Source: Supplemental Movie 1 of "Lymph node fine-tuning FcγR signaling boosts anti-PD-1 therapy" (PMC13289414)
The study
The authors examine how anti-PD-1 antibodies act in tumour-draining lymph nodes of mice, and whether the Fc part of the antibody, which can bind Fc gamma receptors on myeloid cells, matters. They also test nivolumab, a human IgG4 anti-PD-1 antibody, on human cells in culture.

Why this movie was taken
To watch live contacts between human macrophages and activated human CD8+ T cells, without or with nivolumab. The cells come from healthy blood donors; macrophages were grown with M-CSF, and T cells were activated with anti-CD3/CD28 beads so that they express PD-1. T cells are yellow (CellTrace CFSE) and macrophages cyan (CellTrace Violet); both are whole-cell dyes. Left panel: no nivolumab label, presumably the control without it; right panel: + nivolumab. Laser-scanning microscopy (830 nm excitation, 25x objective), shown as 2D maximum projections, one image every 60 s; the printed clock runs from 0 to 40 min. No scale bar is visible.

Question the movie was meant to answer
How do T cells and macrophages behave during contact, and does this differ between the two panels in cell shape, contact or fate of the T cells?

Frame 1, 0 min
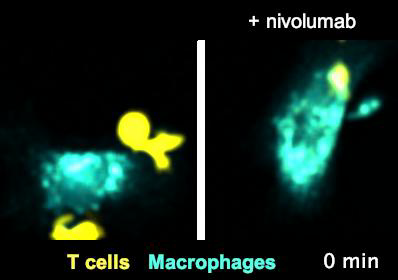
Human macrophages and activated CD8+ T cells share this culture. M-CSF-grown macrophages adhere, spread, and sample or engulf what they touch, and they carry Fc gamma receptors that grip the Fc part of antibodies. The T cells, after CD3/CD28 stimulation, should display PD-1 and crawl by actin-driven protrusion. Nivolumab can bind PD-1 with its Fab arms while its IgG4 Fc engages macrophage receptors, especially the high-affinity FcγRI. It could therefore block PD-1 and also tether the two cells. In other work, anti-PD-1 antibody passed from T cells to macrophages through Fc receptors, and an IgG4 anti-PD-1 made macrophages engulf PD-1-bearing T-line cells in overnight culture (PMC6006217); the movie asks whether nivolumab changes contact, T-cell shape or survival here.

In the control, the T cells look motile: one has a round body with a forked extension beside the macrophage, and another curves an arm toward its opposite side, though either shape could include more than one cell. They lie just outside the macrophage's bright body, but its thin, dim spread cytoplasm reaches farther, so they may already touch it. With nivolumab, a smaller, dimmer T cell already overlaps the margin of an elongated macrophage. The projection cannot say whether it lies on top, is held at the surface or is inside, and one frame cannot attribute its size to the antibody. Both macrophages hold dye in bright granules, probably endolysosomal compartments, around darker areas that may be nuclei or vacuoles.

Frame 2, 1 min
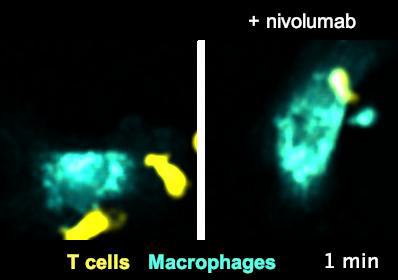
The control T cells are crawling fast enough to change shape and place completely within a minute, as expected of activated lymphocytes driven by actin protrusion and rear contraction. The forked figure is gone: a single polarised cell, narrow at one end and broad at the other, now lies beside the macrophage, and another is just visible at the field edge. My earlier forked "cell" was therefore probably two touching cells, though one-minute sampling leaves identities uncertain. The lower T cell has straightened and nudges the macrophage margin, with a faint veil beside it that may be a thin lamella. The macrophage body barely moves.

With nivolumab, the T cell stays on the same macrophage margin but lengthens, and a small tip now projects past the macrophage's bright edge. That argues against complete engulfment and fits a held but still deformable cell. Fc-mediated tethering could explain this, but so could ordinary adhesion. The nearby macrophage-dyed fragment has become more compact.

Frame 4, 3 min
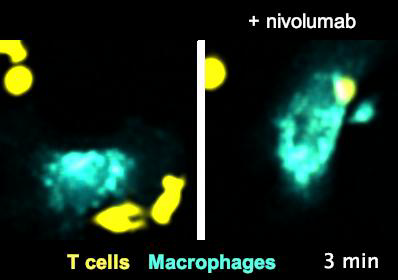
The control T cells keep migrating and probing without settling on the macrophage. The lower one slides along the macrophage's margin, and its faint veil becomes a two-pronged front, supporting my reading of a lamella. Its neighbour broadens at one end, then stretches out as it shifts toward the first cell. Such minute-scale remodelling fits competing actin protrusions, with the cell body following. A round T cell and part of another have also entered, so rounding occurs without nivolumab.

With nivolumab, the contacting T cell withdraws its tip and shortens into a small, nearly round body at the same site. Part still extends past the macrophage's bright margin, again arguing against complete engulfment. Firm tethering could restrain its crawling, but ordinary adhesion or failing health could too. A newly arrived round T cell is larger and brighter, so the attached cell's dimness is not simply a panel setting; prior division, dye loss or fragmentation are possible. The macrophage-dyed fragment lengthened and shortened again, so its earlier compaction was no lasting change.

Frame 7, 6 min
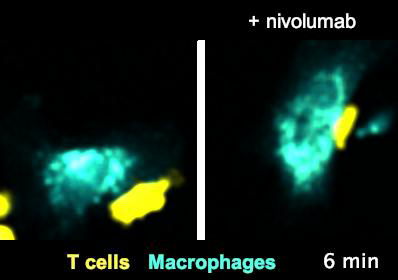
With nivolumab, the attached T cell is still alive enough to crawl. It sends a thin extension down the macrophage's flank, shifts its body along behind it, and by 6 min lies as a slim rod against the margin, more than its own earlier width from where it started. The cell therefore keeps contact while sliding, which fits bonds that break and re-form, whether through Fc-bridged PD-1 or ordinary adhesion. This weakens my ideas of a fixed tether and of failing health, and largely rules out complete engulfment. Its dye signal also recovers as it emerges from the macrophage, so the earlier dimness probably came largely from overlap or depth rather than division or dye loss. The free round T cell has already left.

In the control, the two T cells near the macrophage meet and become one indistinguishable mass, probably clustering because activated T cells adhere to each other. A faint lamella spreads from its outer end. Two other T cells sweep across the field; if the round one is a single cell, it covers about four of its own diameters between 3 and 4 min, far faster than the attached cells, so it is probably drifting in the medium rather than crawling. Both macrophages stay in place.

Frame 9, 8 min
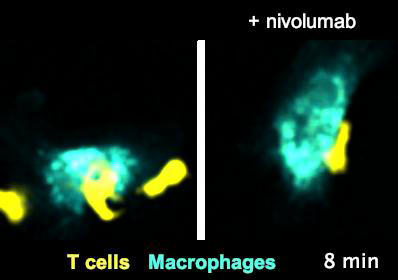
The control T cells end their brief encounter, and one crawls onto the macrophage. By 7 min the mass has resolved into two elongated cells touching end to end, so the clustering I proposed was at most a brief contact. One cell sends a faint veil, probably a lamella, over the macrophage's margin, and a minute later most of its body overlaps the macrophage while a forked rear remains outside. It could lie above, below or in a surface fold, but the exposed rear argues against complete engulfment. Macrophage dye shows through a small gap in it, perhaps where the thin cell bends around a bulge. Extensive overlap therefore does not require nivolumab. The other T cell pulls free, trailing a short tail.

With nivolumab, the attached T cell keeps sliding along the same flank, its broad end leading and overlapping the macrophage edge, its narrow end trailing. This fits continued crawling under adhesion, whether antibody-bridged or not. The macrophage-dyed fragment has left view.

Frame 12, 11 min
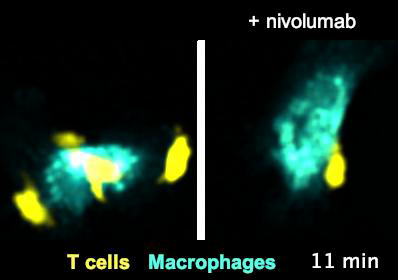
The control T cell settles into broader contact with the macrophage instead of passing straight across. The gap in its body closes within a minute as it sends out several projections, including a thin arm across the macrophage that soon retracts. Its body then stays broad over the macrophage while a short tail remains outside, so lasting overlap still does not require nivolumab. T-cell dye also appears beyond the macrophage's far margin, growing brighter by 11 min. Mixed dye signal between it and the T-cell body suggests a protrusion emerging from above or below the macrophage, but a second T cell arriving at another depth is equally possible. Other T cells keep crawling and reshaping nearby.

With nivolumab, the T cell stretches into a rod as it slides farther along the flank, then shortens into an oval. Contact narrows mainly to its trailing end, where a faint neck meets the macrophage. The rear is probably the last adhesive region holding while the body pulls forward; antibody bridging could contribute, but ordinary rear adhesion would look the same.

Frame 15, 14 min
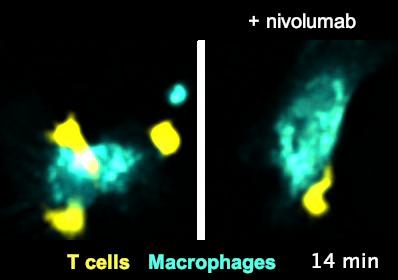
The control T cell now crosses the macrophage instead of settling on it. By 12 min most of its body has moved out beyond the far margin, joined to a narrow rear still overlapping the macrophage. The dye I saw there at 11 min was therefore probably this cell's leading protrusion, not a second T cell. The body stretches to a waist at 13 min, then shortens back toward the macrophage while the rear stays put, as if actin-driven pulling met a rear adhesion or a tight passage. Rear retention therefore does not require nivolumab. A second T cell crawls along the lower margin and by 14 min extends a faint protrusion onto it. A small, round macrophage-dyed body sweeps across the field in two minutes, far faster than the attached T cells and much like the round T cell at 3–4 min, so it is probably floating.

With nivolumab, the T cell bends around the macrophage's lower end and advances, drawing out a narrow tail. The tail's contact slides down the flank too, which again fits renewable adhesion rather than a fixed tether.

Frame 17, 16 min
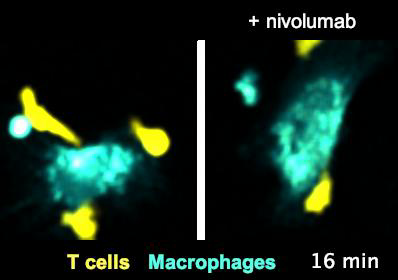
The crossing T cell in the control frees its rear from the macrophage's bright body and crawls outward. By 15 min only a thin tail reaches the far margin. A minute later the body has lengthened behind a new narrow front, with the tail tip still touching or nearly so. The last rear adhesions are probably being stretched, and the macrophage's dim, spread cytoplasm lies alongside, so contact may continue there. The macrophage keeps its shape, so this extensive overlap ended without engulfment. A pale spot within it was already present before the crossing and is about as strong now, so no clear T-cell dye was left behind. A round macrophage-dyed sphere, larger and brighter than the body that drifted past at 12–14 min, appears beside the T cell at 16 min. The lower T cell withdraws its protrusion, then touches the margin again, while another extends an arm toward the macrophage and its body begins to follow.

With nivolumab, the T cell straightens by 15 min, then shortens toward its retained tip instead of breaking away. Antibody bridging could strengthen that hold, but the control cell recoiled similarly at 14 min. A second T cell enters beside the macrophage's faint upper extension.

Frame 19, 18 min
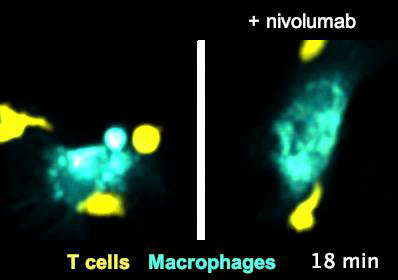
The control T cell that crossed the macrophage pulls clear of its bright body, but its release is not certain. It briefly holds three projections, then loses its rounded upper lobe and shifts outward along another, while its tail still points back and ends beside the macrophage's dim spread cytoplasm. One protrusion probably won the competition for the front. The lower T cell pushes a tip over the macrophage at 17 min, with mixed dye where they overlap, then withdraws it and lies along the margin. A third retracts its arm and becomes nearly spherical, so I was too quick to read that arm as a leading front. Lost polarity or weak attachment could explain its rounding, but one frame cannot establish death. The bright sphere moves along the macrophage's upper edge without being engulfed; its pale core could be saturated macrophage dye or a rounded body carrying both dyes.

With nivolumab, the T cell spreads a new foot away from the macrophage, then draws its body after it, stretching the tail again. The tip has slid slightly farther and is still touching or nearly so. Stretched rears now appear in both panels, so two cells cannot establish an antibody effect.

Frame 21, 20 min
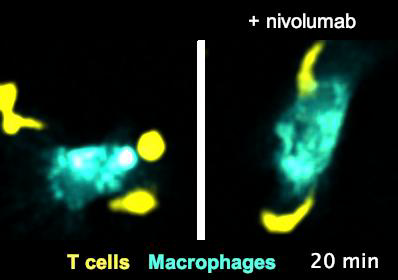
The second nivolumab T cell moves onto the macrophage's main body. It already bordered the dim upper extension; by 19 min it pushes small, uneven protrusions toward the bright part, and a minute later a long body has flowed in behind them. Its blunt front now overlaps the macrophage's upper end, where the dyes mix. The minute between reaching and overlapping fits ordinary exploratory crawling; antibody bridges to the dim extension could have formed earlier, but nothing here shows them. The first T cell stretches away and then bends sharply as its front turns sideways, while its tail slips farther down and keeps at most a fine contact. Its rear adhesion is probably thinning rather than holding at one fixed point.

In the control, the lower T cell leaves the margin behind a faint leading veil, probably a lamella, trailing a short tail. The round T cell stays round without fragmenting, so its fate remains open. The macrophage-dyed sphere, joined to the macrophage by a narrow neck of signal at 19 min, overlaps its edge by 20 min. It may have adhered or begun to be taken up, but rolling over the surface would look the same.

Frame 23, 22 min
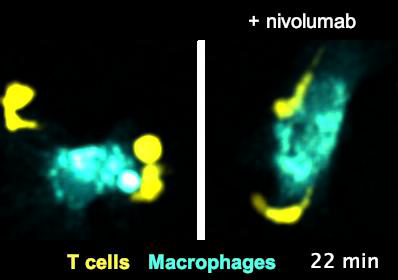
The control macrophage does not take up the dye-filled sphere. It leaves the upper edge, sits between the two T cells at 21 min and reaches the lower margin a minute later, still round, so it probably rolled over the surface or was nudged by a T cell. The lower T cell turns toward the round one, its body now leading in a new direction, and by 22 min a lobe touches or nearly touches it. The round cell stays smooth and intact. The T cell that crossed the macrophage has not left: its body swings back while its tail tip has stayed within about half a T-cell width of one spot since 18 min, beside the macrophage's dim spread edge. A rear hold on the macrophage or the substrate therefore lasts several minutes without nivolumab.

With nivolumab, the second T cell slides along the upper flank. Its front dims where it overlaps the margin, then re-emerges as a bright bulb with a long, thin tail behind, so it was not engulfed. The first cell bends further, sending a dim tip back upward, while its thinning tail stays near the macrophage's lower end. Both cells crawl while keeping contact, which fits renewable adhesion, with or without antibody bridges.

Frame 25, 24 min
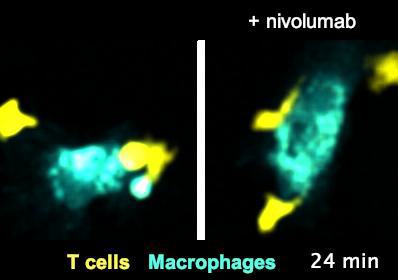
With nivolumab, both attached T cells now push their bodies away from the macrophage while their rears stay in contact. The second cell briefly extends its front down over the margin at 23 min, then swings a blunt front outward by 24 min. Its tail has shortened and slid down the upper flank, so the rear is moving, not anchored. The first cell withdraws its upturned tip and sends its body the other way, its tail still reaching the macrophage's lower end. Competing protrusions probably redirect each front while rear adhesion persists; antibody bridging could prolong that hold. A third T cell enters near the upper extension.

In the control, the round T cell shifts onto the macrophage's edge, where dyes mix, but remains smooth and round. Its crawling neighbour pivots beside it and may have pushed it. That neighbour's tail touches the dye-filled sphere, now tapered toward it and clear of the macrophage, which supports T-cell nudging or pulling over uptake.

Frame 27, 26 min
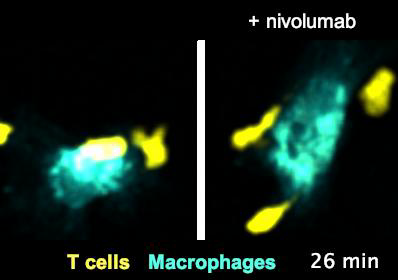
The round control T cell regains polarity and crawls, so its earlier rounding was a reversible state rather than death. By 25 min it parts from its neighbour and pushes a pointed front over the macrophage, its round rear following. A minute later it has become a smooth rod along the macrophage's upper part, with strong dye mixing where they overlap. Its open outer side argues against complete engulfment, though depth is unresolved. The neighbour, now free, changes from a triangle to a forked body, probably with two competing protrusions. The T cell that crossed earlier gives up its rear position by 25 min and slides largely out of view. The dye-filled sphere is no longer distinguishable by 25 min; it may have drifted away or be hidden in the overlap.

With nivolumab, both attached T cells keep pulling outward. The second straightens, then slides farther down the flank with its narrow rear still near the margin; a faint veil beside it may be a lamella. The first contracts into a teardrop trailing a thin tail toward the macrophage's lower end. These persistent rears fit antibody-strengthened adhesion, but ordinary uropod adhesion remains possible. The third T cell moves fully into view without touching the macrophage's bright body.

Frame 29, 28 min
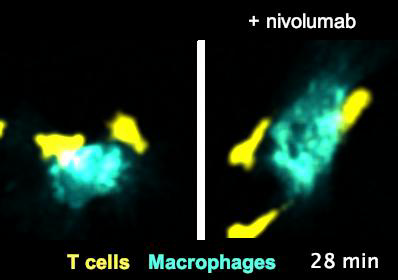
With nivolumab, a third T cell makes contact, so one macrophage now has three T cells touching or nearly touching it. Its soft-edged front, probably a lamella, meets the opposite flank at 27 min; a minute later the cell lies along it as a rod, with dyes mixing at a small patch. Surface bridging could help hold it, but arrival by crawling needs no antibody. The second cell straightens, then broadens into a two-lobed front, its narrow rear still near the flank. The first pulls partly out of view, and its tail thins into a faint, beaded thread, probably a membrane tether or retraction fibre close to yielding.

In the control, the recovered T cell slides along the macrophage and outward, spreading several lobes until only one corner overlaps. It emerges intact, which argues against engulfment; that corner still covers the macrophage's pale spot, so dye transfer cannot be judged yet. Its neighbour resolves the fork into one broad body with a short tail, fitting competition between fronts.

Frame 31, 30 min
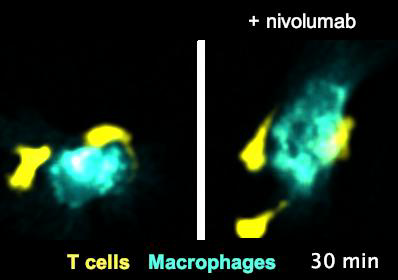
The third nivolumab T cell turns a side contact into broad overlap. It slides down the flank, and by 30 min much of its dimmed, ragged body mixes dye with the macrophage. It could be spreading over it, squeezing beneath it or entering a surface fold; the exposed outer edge argues against completed engulfment, but early uptake cannot be excluded. The first cell stretches out of view, then recoils, its tail now thicker and bulb-tipped, so my thread "close to yielding" held or re-formed. The second swings alongside the flank, then shortens into a teardrop with its tail still directed there.

In the control, the recovered T cell spreads several lobes and crawls clear. The pale spot on the macrophage, present since the start, is now about three times larger than before this overlap; but the macrophage has become slightly more compact and its own dye saturates more of it, so this cannot be read as transfer. Its neighbour arches over the upper margin and extends a faint strand around the macrophage, beyond its earlier tail, probably a thin protrusion or lamella edge. Close wrapping contact therefore also forms without nivolumab.

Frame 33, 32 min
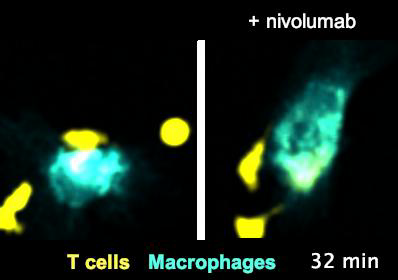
With nivolumab, the third T cell moves fully within the macrophage's outline. At 31 min its dimmed body still reaches the lower flank; by 32 min the mixed dye lies at the macrophage's lower end and no separate outer edge remains. My argument from its exposed edge no longer holds, so uptake is a real possibility. Yet moving about a body length in a minute also fits a live cell squeezing beneath or crawling over the macrophage, and re-emergence would favour that. The second T cell slides down beside the flank, trailing a faint thread. The first cell's tail thins again but still reaches toward the macrophage, so its tension probably fluctuates.

In the control, the wrapping T cell withdraws its strand by 31 min and moves back along the upper margin, its trailing lobe shrinking. The wrap was therefore temporary. The recovered T cell crawls away. A round T cell appears at 31 min, and one lies across the field a minute later: either a floating cell or two different cells.

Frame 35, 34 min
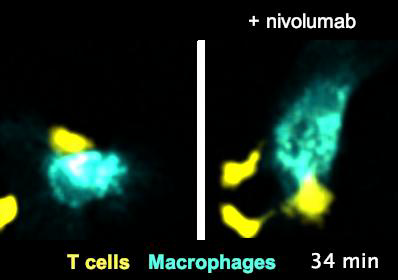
With nivolumab, the third T cell crawls out of the macrophage's outline, the re-emergence I said would argue against uptake. At 33 min its ragged front, probably lamellae, passes the lower margin. A minute later most of the body lies outside, bright again, with a narrow rear still overlapping the macrophage and mixing dye there. It was therefore probably squeezing beneath or crawling over the macrophage, and its dimming came largely from depth or overlap. The control cell crossed in a similar way, so neither the passage nor the lingering rear requires nivolumab. The second T cell pushes a blunt front outward, its thin tail pointing to the flank. The first cell's tail fades, then reappears as the body bends back into view, ending near the third cell's ragged edge.

In the control, the formerly wrapping T cell shortens, then slides along the upper margin, still touching. The round cell disappears within a minute, favouring a floating cell, and the recovered T cell crawls partly out of view.

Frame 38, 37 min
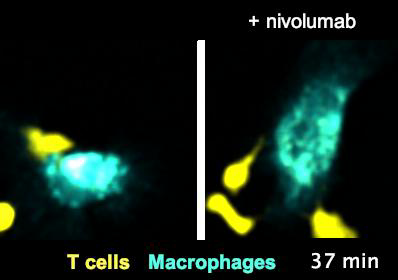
With nivolumab, the third T cell finishes its passage and crawls away alive. By 35 min it clears the macrophage's bright lower end behind a forked front. One prong has become a ruffled veil, probably a lamella, by 36 min, and a minute later the cell is partly out of view, trailing at most faint threads. The mixed-dye patch goes with it, and T-cell signal over the macrophage is no higher than before this contact, so there was no engulfment or obvious transfer. A dim macrophage process shows where the cell had been; a dim skirt lay there before the cell arrived, so it was probably mainly uncovered, though adhesion may have reshaped it.

The second T cell stretches into a rod, then recoils into a teardrop, yet its tail tip stays at nearly one spot beside the flank for three minutes. Unlike its earlier sliding, this fits a firm anchor; an antibody bridge, ordinary adhesion or attachment to the substrate could provide it. The first cell's tail fades to a trace as its body lengthens away, so that link is probably yielding.

In the control, the T cell slides along the margin behind a veil that its body then fills, keeping a side lobe in contact.

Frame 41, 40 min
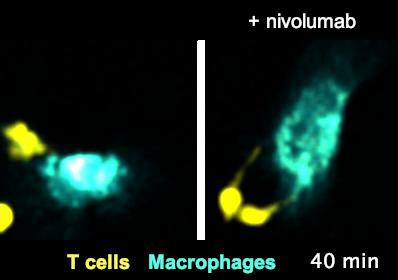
With nivolumab, two T cells end the movie with stretched rears still directed to the macrophage. The second crawls away until it touches the first, then rounds up by 40 min on a longer, thinner tail. That tail's tip has moved only slightly outward, so its hold, on a dim macrophage edge or the substrate, largely resists the pull. The first cell's link is lost from view at 38 min, with no T-cell signal spanning the gap. A minute later its body has recoiled and its thickened tail meets a narrow strand from the macrophage's lower end, with mixed dye at the junction. The link had therefore either thinned beyond detection or broken and re-formed, so my "yielding" was at most temporary. T-cell pulling may draw out that strand, or the macrophage may be extending it. The third cell leaves entirely.

In the control, the T cell withdraws its side lobe and crawls off, leaving only a faint strand toward the macrophage.

No T cell is visibly engulfed or killed in either panel. Thin, thread-like rears are commoner and last longer with nivolumab, which fits PD-1–Fc receptor bridging, but the control cell that crossed also kept a rear beside its macrophage for several minutes, and one macrophage per panel cannot establish an effect.

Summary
Activated CD8+ T cells crawl over a culture of adherent macrophages by pushing out actin-driven fronts, then pulling their rears free. Nivolumab could add grip by binding PD-1 with its Fab arms and macrophage Fc gamma receptors with its Fc. Without it, one T cell climbed onto the macrophage by 8 min, had mostly crossed by 12 min and cleared its bright body by 18 min, but its tail stayed beside the macrophage's dim spread edge until 24 min. Another became round, regained polarity by 25–26 min and crawled on. Its neighbour wrapped the upper margin at 30 min, then left by 40 min with only a faint strand behind.

With nivolumab, the first T cell was on the macrophage at 0 min. It slid down the flank, trailed a rear tail from about 14 min, and reached a macrophage strand at 39–40 min, although no link was visible at 38 min. A second bordered the dim extension from 16 min, overlapped the main body by 20 min and ended on a long, thin tail. A third made contact at 27–28 min, passed within the macrophage's outline at 32 min and left alive by 37 min. Both macrophages stayed in place; the control one became slightly more compact.

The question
The movie answers it only partly. T cells in both panels crawled, elongated, overlapped macrophages, trailed stretched rears and came away, so none of these requires nivolumab. The possible difference lies in how long and how thin the rears become. With nivolumab, two of three contacting T cells trailed thin tails toward the macrophage for about 18 and 26 min, still present at the end, though with gaps in what can be seen. The control crossing cell kept a shorter, thicker tail for about ten minutes (15–24 min) before leaving the field. Late nivolumab tails and the late control tail all end beside dim macrophage edges or on the substrate, where true contact is unresolved. Antibody bridging would explain longer retention, but one macrophage per panel, untracked cells and no label for antibody or receptors leave it unproven. No T cell was visibly engulfed or killed in either panel. In other work an IgG4 anti-PD-1 led macrophages to engulf T-line cells in overnight culture (PMC6006217), so 40 min may be too short to see it; small-scale membrane transfer and T-cell function were not tested.

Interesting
1. With nivolumab, the second T cell's tail slid at first, then held nearly still from 35 to 40 min while its body moved. Receptors may gather at the rear and turn mobile adhesion into an anchor. Yet a control tail also held within about half a T-cell width from 18 to 24 min, so anchoring itself needs no antibody. I am moderately sure of the change, unsure of its cause. Labelled PD-1 and nivolumab, compared with Fc-silent antibody and FcγRI blockade, over many cells, would test it.

2. A macrophage strand met the first T cell's tail at 39–40 min, with mixed dye at the junction. The T cell may be pulling out macrophage membrane, or the macrophage may be reaching out: in other work, Fc receptor-bearing cells, including macrophages, place membrane patches on CD4 T cells, with thin protrusions from receptor-bearing cells seen to do so and T-cell-binding antibodies enhancing it (PMC11031382). Strand contact is likely; transfer is only a guess. Three-dimensional imaging with separate membrane dyes, plus flow cytometry after separation, would test it.

3. T cells passed within the macrophage's outline in both panels (control 8–16 min, nivolumab 30–36 min) and came out crawling, with no clear rise in T-cell signal left on the macrophage just after either passage. They may squeeze beneath it, so overlap in fixed images could be mistaken for engulfment. I am fairly sure of the passage, not of its depth. Z-stacks with a pH-sensitive T-cell dye would settle it.

